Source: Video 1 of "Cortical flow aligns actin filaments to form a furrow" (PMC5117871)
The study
The authors film cortical actin filaments and myosin in one-cell C. elegans embryos, measure filament orientation, cortical movement and cell outline, and compare these with a physical theory of the cortex, to ask what arranges actin filaments where furrows form.

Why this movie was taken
It is part of the basic description of the unperturbed embryo (no RNAi). One embryo carries Lifeact::mKate2, which labels actin filaments, and NMY-2::GFP, which labels non-muscle myosin II at its endogenous level. Three panels in grey: left, Lifeact::mKate2 in a medial plane (cell outline); centre, NMY-2::GFP in a cortical plane; right, Lifeact::mKate2 in the same kind of cortical plane. Spinning disk confocal; the methods give one image every 2 s, with the medial plane 12 µm above the cortical one, and embryos slightly compressed on agar. Anterior is left in the paper's matching figure, so probably here too. Clock in min:s, 00:00 to 21:00. Scale bar 10 µm.

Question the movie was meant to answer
How do cortical actin, cortical myosin and the cell outline change over time in the one-cell embryo, and where?

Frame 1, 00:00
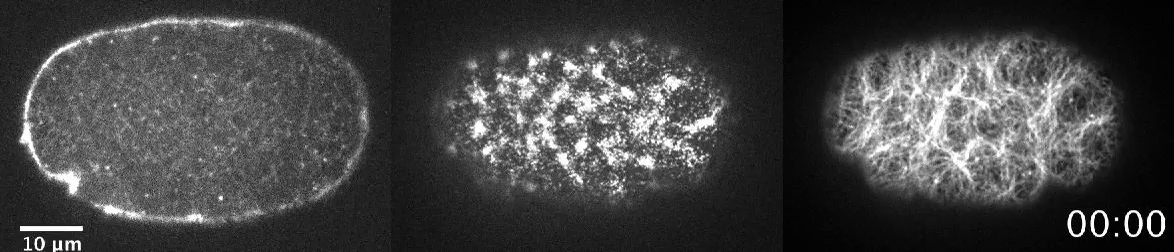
The one-cell *C. elegans* embryo is wrapped in a thin actomyosin cortex under its membrane: crosslinked actin filaments, here marked by Lifeact, pulled on by bipolar minifilaments of the non-muscle myosin NMY-2. In other work on this zygote, RhoA pulses drive myosin into short-lived contractile foci. A cue from the sperm centrosome then lowers contractility at the future posterior, and the cortex flows anteriorly, carrying anterior PAR proteins. A transient pseudocleavage furrow follows, and cytokinesis comes later. The movie asks how actin and myosin rearrange through these phases, and whether flow that compresses the cortex could align filaments where furrows form.

At present the cortex is highly contractile, probably around the onset of polarization. NMY-2 is gathered in coarse foci over most of the surface, with finer puncta between them toward the presumed posterior. Actin forms thick bundles that meet at star-like nodes around sparser meshwork, as expected if the foci gather filaments, and no single orientation dominates. The medial outline has no furrow encircling the cell, but it folds sharply inward near the presumed anterior, probably a contractile ruffle. Cortical actin is already weaker at the opposite pole, which hints at early asymmetry, though one frame cannot show flow.

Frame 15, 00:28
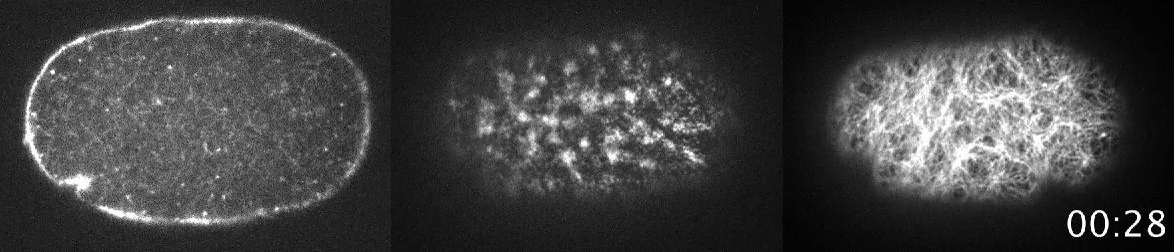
The cortex is still remodelling locally rather than flowing as a whole. Some NMY-2 foci in the central and anterior cortex disperse while others brighten within about 20 s. Those that persist move by only about a micrometre, too little for sustained anterior flow across this region. This fits pulsatile contractility, in which RhoA probably switches on and off patch by patch.

Actin bundles that met at large star-like nodes give way to a finer, more even meshwork, and the sparse patches near the presumed posterior partly fill in. Filaments are probably released as foci disassemble, with turnover rebuilding the mesh. Toward the posterior, NMY-2 clusters form streaks running roughly along the long axis, a possible early sign of directional stress.

The late fall in NMY-2 signal comes with blurring, so it probably reflects focus rather than myosin loss. The anterior fold persists and no encircling furrow has formed.

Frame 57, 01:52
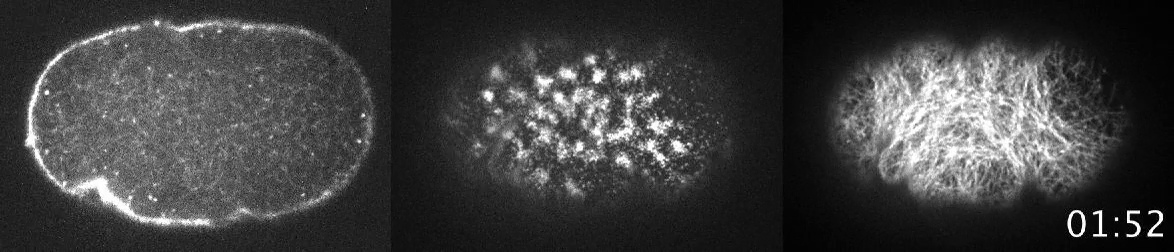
The zygote now appears to break symmetry: contractility falls at the posterior while the rest of the cortex keeps pulsing. Large NMY-2 foci disappear there, leaving scattered puncta, and cortical actin thins to a sparse mesh. This starts on one side of the posterior cortex at about 01:24, then spreads. The cue is probably the sperm centrosome lowering RhoA activity, though neither is labelled.

Cortical flow begins at the same time. Posterior actin and NMY-2 speed up from about 1.5 to 3 µm/min toward the anterior between 01:12 and 01:44, and also slide at 1–2 µm/min away from the cleared side, as expected if the cue lies beside the pole. The edge of the dense actin retreats a few micrometres in under 30 s, farther than this flow alone would carry it, so local disassembly probably contributes. Just ahead of this edge, bundles that had met at nodes give way to many filaments running across or obliquely to the long axis, as expected if converging flow compresses the network and rotates filaments. Farther forward they follow broad arcs.

The anterior fold deepens and shallow ingressions appear on both flanks, but no complete furrow has formed. The earlier posterior NMY-2 streaks did not last, so they were weak evidence for directional stress.

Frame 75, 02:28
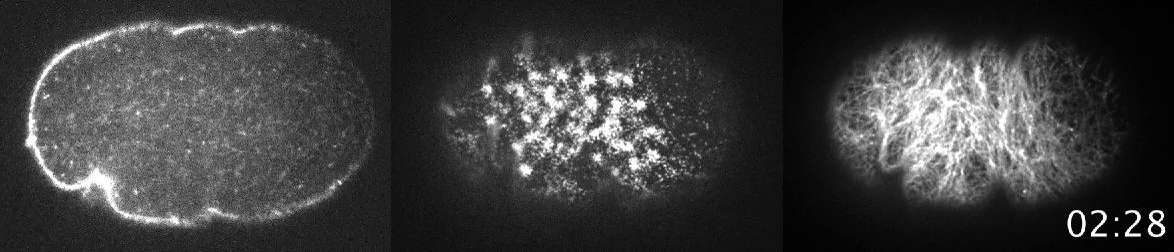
The zygote now has two mechanically distinct cortical domains, and the contractile one is moving anteriorly. NMY-2 foci have cleared from roughly the posterior third, leaving fine puncta, while foci crowd together in the central and anterior cortex. In the medial plane, actin also dims around the posterior pole but stays strong anteriorly. Actin nodes near the boundary can be followed moving a few micrometres anteriorly, so flow contributes to the retreat. Foci disassembling at the posterior edge probably add to it, as that edge moves farther than most nodes.

Behind the boundary, actin opens into a sparse mesh with a few bright puncta, possibly endocytic patches. Just ahead of it, the broad arcs and oblique bundles give way to filaments running mostly across the long axis. Cortex flowing into a slower, crowded region would be compressed along that axis and rotate filaments this way, although new oriented assembly is not excluded. The anterior fold tightens, but the flank ingressions stay shallow, so this alignment precedes any encircling furrow.

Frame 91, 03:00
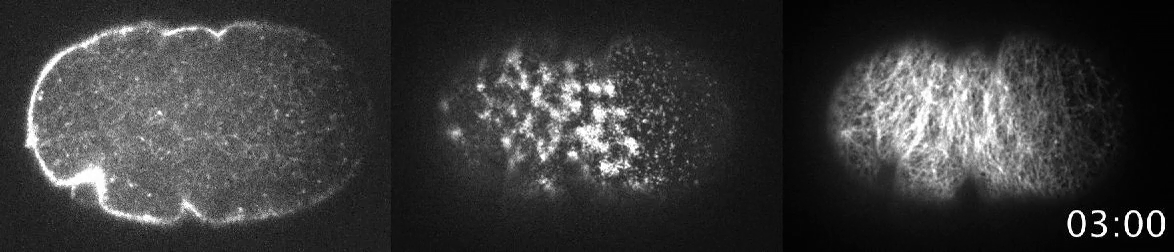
The zygote is now in sustained anterior cortical flow. Individual NMY-2 foci persist for the whole half minute and move forward together, though they still change shape and brightness. Judged against embryo length, those near the boundary move about 3–4 µm (roughly 6–8 µm/min), and those farther forward nearer 2 µm. The faster cortex behind is therefore closing on slower cortex ahead, shortening the network along the long axis. This strengthens the case for compression, inferred earlier mainly from actin orientation.

Actin responds where expected: filaments just anterior to the boundary sharpen into a denser transverse band, while the posterior mesh thins further. Such a band can now pull around the circumference. At the same axial level, the posterior pair of flank ingressions deepens, more on one side, and shifts anteriorly by a few micrometres, probably carried with the cortex. This is probably the beginning of the pseudocleavage furrow, following alignment that was already visible, but it remains shallow and is not shown to encircle the cell.

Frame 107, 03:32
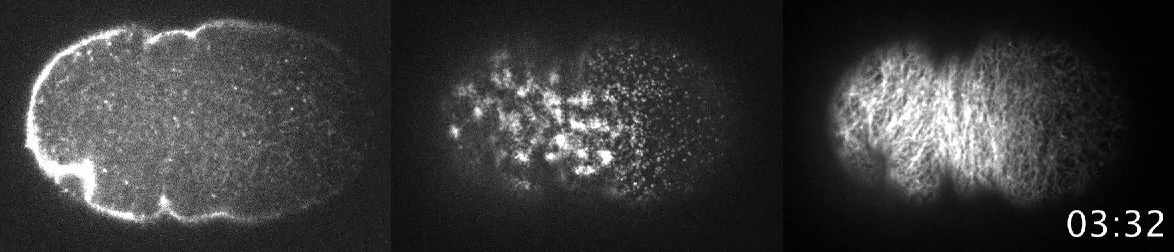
The zygote's flow is now shaping a pseudocleavage furrow. NMY-2 foci near the domain boundary keep travelling anteriorly, about 3.5–4 µm in 32 s (roughly 7 µm/min, scaled to embryo length). Those farther forward cover nearer 2 µm, so compression along the long axis continues. The posterior flank ingressions shift forward by a similar distance, supporting the idea that the furrow is carried with the cortex rather than fixed in place.

Actin filaments pack into a narrower, strongly transverse band, and the cortical plane now narrows into a waist from both sides near it. Myosin forms no matching ring: NMY-2 stays in separate foci around the waist, several of them shrinking or fading. Aligned filaments could therefore direct tension around the circumference without a continuous myosin band, though force is not measured here. Fine NMY-2 puncta extend farther forward as foci leave.

The posterior actin mesh now looks more even and filled in, so its earlier thinning did not continue; assembly or slightly better focus could explain this.

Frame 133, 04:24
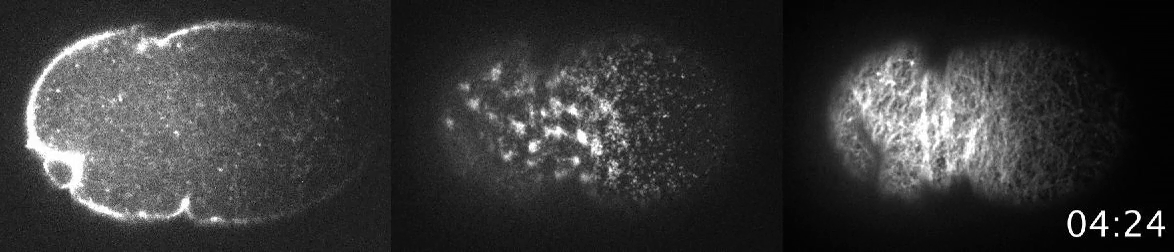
The zygote renews its pseudocleavage furrow while compressing it. On one flank, the earlier ingression drifts anteriorly and flattens as a new one forms behind it by about 03:52. The new fold moves forward about 3–4 µm in 32 s and sharpens into a cleft. The furrow seen at 03:32 is therefore not one persistent structure: carried folds can relax and be replaced nearer the domain boundary. The opposite flank's ingressions draw together farther anteriorly, leaving the furrow oblique.

Between the flanks, the broad aligned actin band resolves into a few thick transverse bundles. Late on, the foremost bundle barely moves while the next closes on it, direct evidence of local convergence. Bundling by crosslinkers or myosin probably helps. Anterior actin opens into a looser mesh.

Cortical flow is near its peak. NMY-2 foci separate, and many anterior ones shrink, but those at the boundary keep advancing at about 5 µm/min. Posterior puncta stream in behind them at roughly 8–10 µm/min, while the anterior cortex moves at only 1–2 µm/min. The whole span is thus shortening along the long axis, and still no myosin ring forms. The anterior fold now surrounds a rounded, unlabelled space, possibly a polar body or trapped extracellular pocket.

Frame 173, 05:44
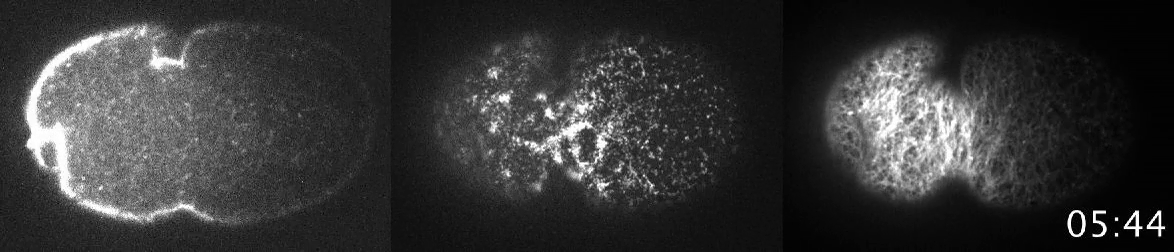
The zygote has built its deepest pseudocleavage furrow so far, and it keeps this furrow in place by replacing moving folds. On the flank that held the sharp cleft, that cleft drifts anteriorly by roughly 3 µm. A second fold appears behind it from about 05:04, and the first then flattens into a shallow indentation. On the opposite flank, the ingression broadens posteriorly into a flat-floored notch several micrometres deep. Invagination is thus lopsided, but the two sides now face each other, so the furrow is less oblique.

Actin at the waist turns over similarly. The foremost transverse bundles disperse into a disordered anterior mesh while aligned bundles reappear farther back. There, posterior cortex still arrives at about 6–8 µm/min, while the waist moves at 3–4 µm/min and the anterior cortex at 1–2 µm/min or less, so compression continues. The furrow now separates dense anterior actin from sparse posterior actin.

NMY-2 foci fragment into smaller clusters, linked near the waist into an irregular network with an open loop, and posterior puncta coarsen. No circumferential myosin ring forms, again pointing to aligned actin. Large foci are fewer, yet NMY-2 beside the waist covers as much cortex as at 04:24, so contractility there is reorganized rather than clearly waning.

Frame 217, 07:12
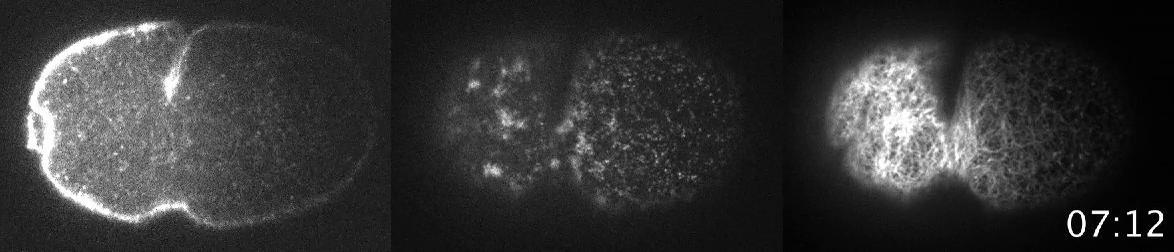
The zygote stops replacing its pseudocleavage folds and drives one of them deep. The flat-floored notch closes into a narrow slanting cleft as its posterior wall swings toward the anterior one, and its depth roughly doubles to about 10 µm. Its actin-rich tip stays at nearly the same axial position. The opposite ingression sharpens, then rounds out with little net deepening, so the furrow remains lopsided.

The NMY-2 loop beside the waist is squeezed along the long axis until its sides become transverse or oblique streaks, which suggests that compression can realign myosin too. These streaks then break up and dim, still without forming a ring. Focal NMY-2 falls by more than half beside the waist, although softer focus may exaggerate the loss; anterior foci persist. Inflow from the posterior slows from about 6 to 4 µm/min but keeps closing on the slower waist while the cleft deepens.

The posterior cortex also slides sideways, toward the shallower flank, at about 3 µm/min, while the anterior cortex drifts the other way at about 1 µm/min. This fits the chiral counter-rotation known in this zygote (PMC4269833).

Transverse actin bundles persist across the narrowing waist, probably carrying much of the tension, between a dense, disordered anterior network and a fuller posterior mesh. The anterior-pole fold flattens and its pocket shrinks, so that ruffle is relaxing.

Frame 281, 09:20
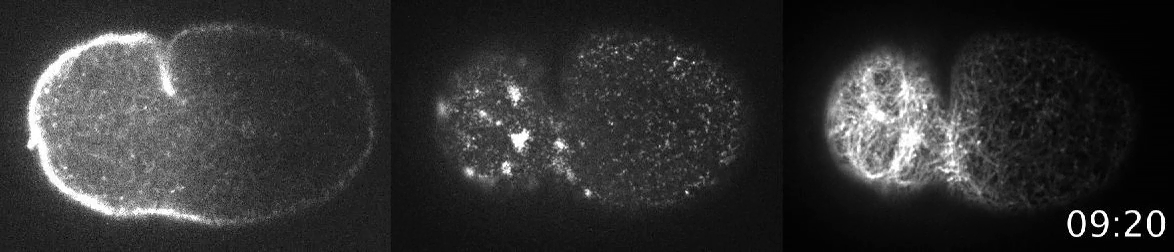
The zygote's pseudocleavage furrow passes its peak and relaxes one side at a time. The shallower ingression first sharpens to a point by about 07:52–08:16, then drifts slightly anteriorly and is nearly flat by 09:20. The deep cleft holds its depth until about 08:56 and has only begun to shorten and tilt. Around the waist, the tight transverse actin bundles loosen into a patchier, less ordered band. Convergent flow dies away at the same time: posterior cortex still advances at 1–2 µm/min near 08:00–08:20, stops by about 08:40 and drifts back by 09:00. Turnover is then probably no longer countered by compression.

The anterior cortex, however, keeps contracting and coarsens. Its NMY-2 foci have not cleared, and from about 08:16 they regroup into fewer, larger, brighter ones. The dense actin mesh coarsens into thick bundles that meet at nodes and encircle rounded, sparser patches. The foci probably pull filaments inward, as in the first frames. Contractility thus falls at the waist while it persists, more concentrated, in the anterior.

Posterior actin dims and NMY-2 stays in fine puncta, so the domains remain distinct. The anterior-pole fold has smoothed out.

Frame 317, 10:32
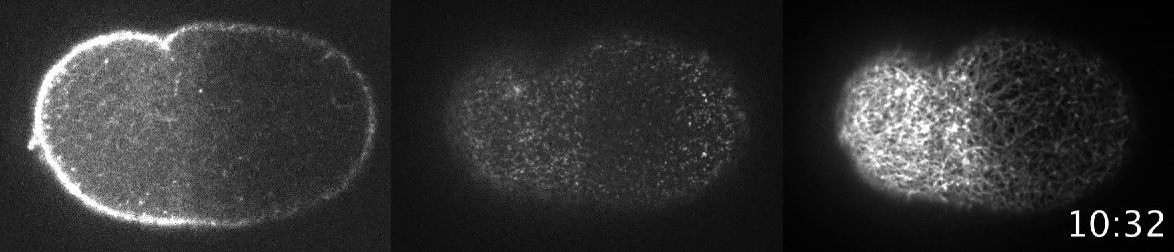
The zygote loses its anterior contractile foci and resolves its pseudocleavage furrow while keeping its front–back asymmetry. The large NMY-2 foci shrink one after another, and the last fades after 10:20, leaving fine puncta across the anterior. Focus may exaggerate this dimming, but posterior puncta stay distinct. Actin follows: thick bundles and sparse patches give way to a dense, fine mesh without a dominant orientation. The largest actin node remains visible after its myosin focus has nearly vanished, so filaments probably spread and turn over once pulling stops.

The remaining cleft shortens steadily from about 10 µm to 3–4 µm and the cortical waist widens, as expected when aligned bundles and the tension they carry are lost. Cortex in both domains now drifts slowly back toward the posterior, at roughly 1–2 µm/min.

Actin density still steps down near the former furrow. NMY-2 now forms an anterior field and a cluster of brighter puncta near the posterior pole, with a depleted zone between. This resembles the known shift from polarity establishment to maintenance, when CDC-42 is thought to replace RhoA as the main regulator of anterior myosin.

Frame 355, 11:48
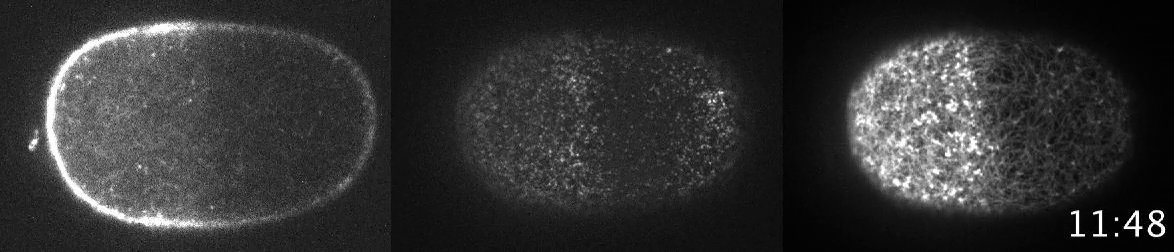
The zygote finishes pseudocleavage and rounds up, but keeps its domains. The last cleft flattens steadily to a faint dent by 10:56 and is essentially gone by 11:20. As it opens, the anterior surface draws back 1.5–2 µm from the small actin-positive body outside, probably a polar body. The posterior pole stays put, so the cell shortens as stored shape strain is released.

The step in cortical actin near mid-cell stays sharp but shifts posteriorly by about 2 µm, as the surrounding cortex drifts the same way at 1–2 µm/min. Asymmetry therefore survives without a furrow and while the establishment flow has reversed.

Anterior actin changes texture: the fine mesh gives way to compact clusters and short, branching chains that keep rearranging and stand out by 11:36. NMY-2 remains in fine puncta without matching large foci, so pulsatile contraction is an unlikely cause. The timing matches filopodia, which in other work peak in the anterior just after the pseudocleavage furrow relaxes (PMC6679585). Lifeact::mKate marks filopodia poorly, so these clusters could be their more stable bases, or cortical patches. The posterior keeps a thin, disordered filament mesh.

The posterior NMY-2 puncta draw into a brighter polar patch, keeping the intervening zone depleted.

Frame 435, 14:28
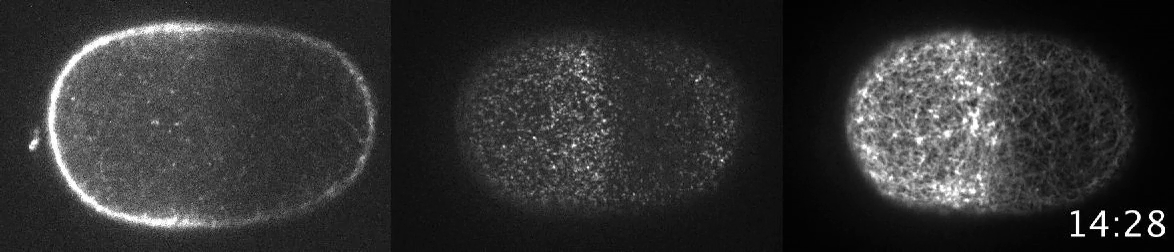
The zygote is in a mechanically quiet maintenance phase: it keeps a smooth outline while reloading its anterior cortex with myosin. NMY-2 puncta there grow denser and brighter, mostly by 13:36, and end at a clearer edge near mid-cell. The puncta stay fine and separate, without pulsatile foci. Posterior puncta meanwhile dim and spread out, so focus alone cannot explain the opposite trends, and the polar patch noted at 11:48 was temporary. CDC-42 activity probably sustains the anterior myosin, though it is unlabelled.

Anterior actin clusters become sparser from 12:16, exposing a fine filament mesh. By 13:36 the remaining clusters lie mostly along the domain boundary and around the anterior rim, and they keep changing shape. Patch or filopodium assembly is probably waning over much of the anterior, with local persistence at the boundary.

The actin step creeps 2–3 µm farther toward the posterior in 2 min 40 s, with cortical drift of about 1 µm/min or less, and no strong transverse alignment or ingression develops there. A sharp boundary rich in actin and myosin is therefore not enough to make a furrow, consistent with a need for stronger compressive flow.

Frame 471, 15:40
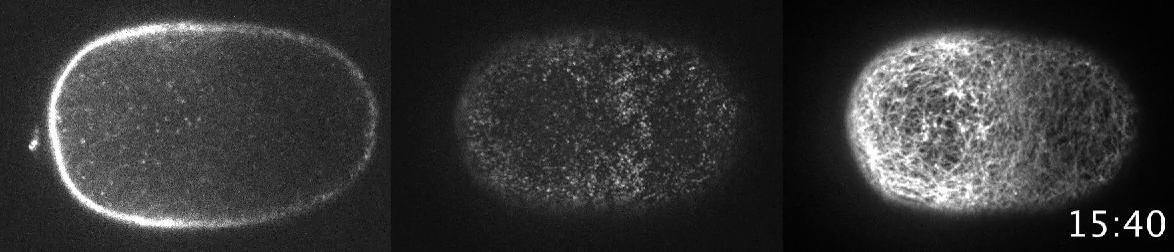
The zygote leaves its maintenance state and begins preparing for cytokinesis. The anterior NMY-2 field thins from about 14:40, and by 15:16–15:28 its edge near mid-cell has dissolved, leaving puncta spread over both domains. By 15:40 the middle of the anterior cortex is depleted and NMY-2 gathers in a loose transverse band several micrometres posterior to the old edge. Anterior-directed flow resumes just before, from about 15:12, reaching 3–4 µm/min in the posterior and 1–2 µm/min in the anterior. The band appears within about 12 s, in which this flow covers less than a micrometre, so local recruitment is more likely than flow alone. Anaphase has probably begun: in other work, spindle signals raise RhoA activity at the equator while astral cues lower polar contractility, and this spindle sits off-centre toward the posterior. None of these is labelled here.

Actin clusters disappear from the domain boundary, whose sharp step softens as posterior actin becomes denser. Filaments just behind it run more across the long axis from about 15:04, hinting at early alignment. Anterior filaments form arcs around a sparser centre. The outline stays smooth, so myosin patterning precedes ingression.

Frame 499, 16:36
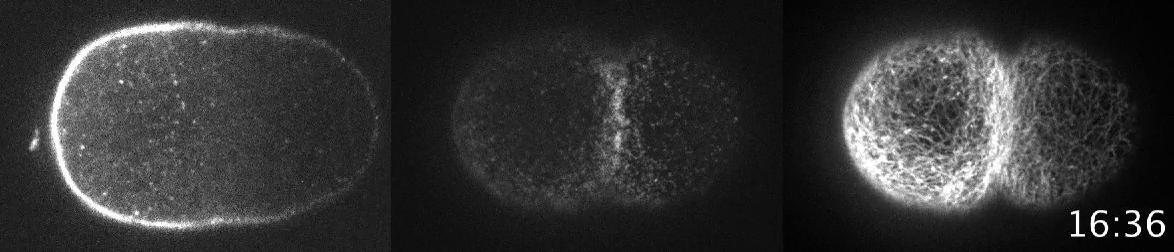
The zygote now assembles its cytokinetic contractile band and begins to furrow. NMY-2 at the equator tightens within about a minute from a loose field roughly 7 µm wide into a continuous band about half that width, its centre ending 2–3 µm farther anterior. Myosin thins over the anterior cortex, while scattered puncta persist posteriorly. Local RhoA-driven recruitment probably starts the band. Flow could then tighten it: posterior cortex moves into the band at 3–5 µm/min while anterior cortex nearly stops, so the equator is compressed from one side.

Actin follows: its softened mid-cell step sharpens by 16:00, and transverse filaments become a dense bundle by 16:16–16:24. Anterior actin clusters disperse, leaving a sparse centre inside arcs that merge with the band. The cortex also begins to rotate around the long axis: from about 16:12 anterior actin slides sideways at 5–7 µm/min, faster than it moves lengthwise, and posterior actin more slowly the same way. Shallow dents appear on both flanks by 16:24–16:36, so myosin enrichment and filament alignment precede ingression. The waist looks deeper in the cortical plane because that surface lies close to the furrow.

Unlike pseudocleavage, this furrow combines aligned actin with a matching myosin band. Alignment is thus common to both, whereas a myosin band is not.

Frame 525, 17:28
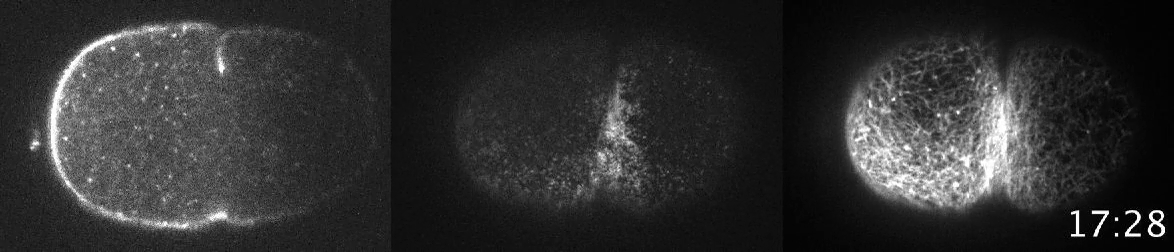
The zygote's cytokinetic furrow now ingresses fast, mainly from one flank, while the cortex rotates around the long axis. Anterior actin slides toward the leading flank at about 7 µm/min at 16:36, 10–12 µm/min near 17:00 and 7 µm/min by 17:30, covering roughly 8 µm, while posterior actin moves more slowly the same way. The outline stays put, so the cortex itself is turning. In other work, compressing zygotes strongly enhances such rotation (PMC6803361), which fits this mounting.

The leading dent sharpens by 17:04 and folds into a tight cleft, lengthening from about 3 to 7 µm in 24 s (roughly 10 µm/min), with actin concentrated at its tip. On the opposite flank, actin thickens but the surface barely dents. Lopsided closure is known in this zygote: in other work, anillin and septins promote it (PMC12013513), and a side with slightly more contractility or alignment can outrun the other.

The NMY-2 band loosens into a wedge, narrow near the leading cleft and broad toward the lagging flank, where puncta also spread over the adjacent anterior cortex. The densest transverse actin likewise shifts that way. Rotation carries cortex in the opposite direction, so the leading part has probably folded below the cortical plane, while rotation may bring the extra puncta into view from the lagging side. Anterior filaments on the leading side now run more along the long axis, perhaps stretched by rotation or drawn into the cleft, while those beside the furrow stay transverse.

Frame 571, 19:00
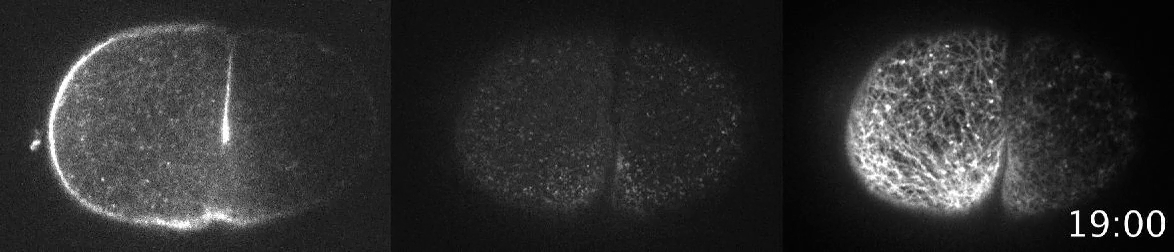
The zygote's cytokinetic furrow cuts across the cell mostly from the leading flank. Its cleft lengthens from about 7 to 18 µm, initially still near 10 µm/min but nearer 5 µm/min after 18:32. Actin stays concentrated at the tip, while the walls behind it lie together as one thin line, the forming AB–P1 boundary. The opposite flank only forms a shallow notch, so closure is strongly eccentric and not yet complete.

At the surface, cortical rotation fades from about 7 to 2–3 µm/min by 18:00, and cortex is now drawn into the furrow from both sides at 2–5 µm/min. The groove spreads toward the lagging flank. The NMY-2 wedge retreats ahead of it, splits into streaks along both lips by 18:16–18:32, then breaks into puncta. Most of the ring has probably folded below this plane, though myosin disassembly could contribute; its medial tip is unlabelled for NMY-2. Transverse actin shrinks to an arc along the anterior lip.

Away from the furrow, the sparse anterior centre refills with a crisscross mesh, probably by new assembly, since flow toward the furrow continues. Posterior cortex stays dimmer, but in other work Lifeact::mKate itself collects in the anterior and is inherited mainly by AB (PMC6679585), so the real difference in actin is probably smaller.

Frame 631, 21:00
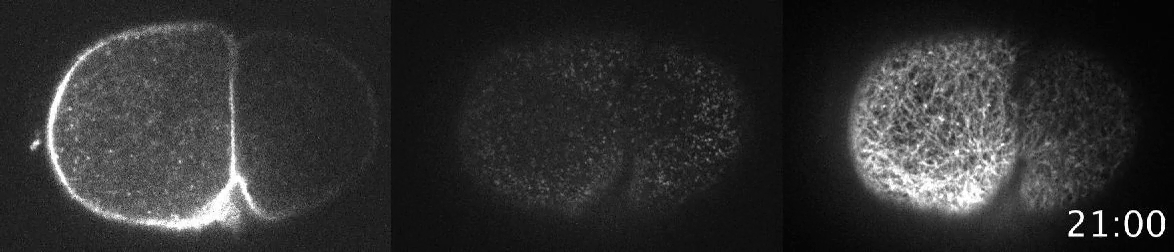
The zygote completes ingression in this plane and becomes two cells, a large AB and a smaller P1. The leading cleft keeps advancing at about 6–8 µm/min, slightly faster than late in the last interval, and its tip reaches the actin-rich lagging side by about 20:00. That side contributes little until then, so closure is eccentric to the end. An actin-filled wedge then opens into two walls, AB's thick and P1's thin, as the daughters round away from each other. The wedge is probably tilted furrow cortex. The bright tip disperses, probably as the ring disassembles; abscission itself is not visible.

AB replaces its long crisscross filaments with a denser mesh of shorter, unaligned ones, consistent with turnover as furrow flow dies away between 19:12 and 20:00. P1 keeps a dimmer mesh, so the asymmetry seen with this probe survives division, although Lifeact::mKate favours AB and probably exaggerates it. NMY-2 puncta brighten near P1's posterior pole from about 20:20, while AB's stay fine. This resembles the zygote's earlier polar patch, but its cause is not shown.

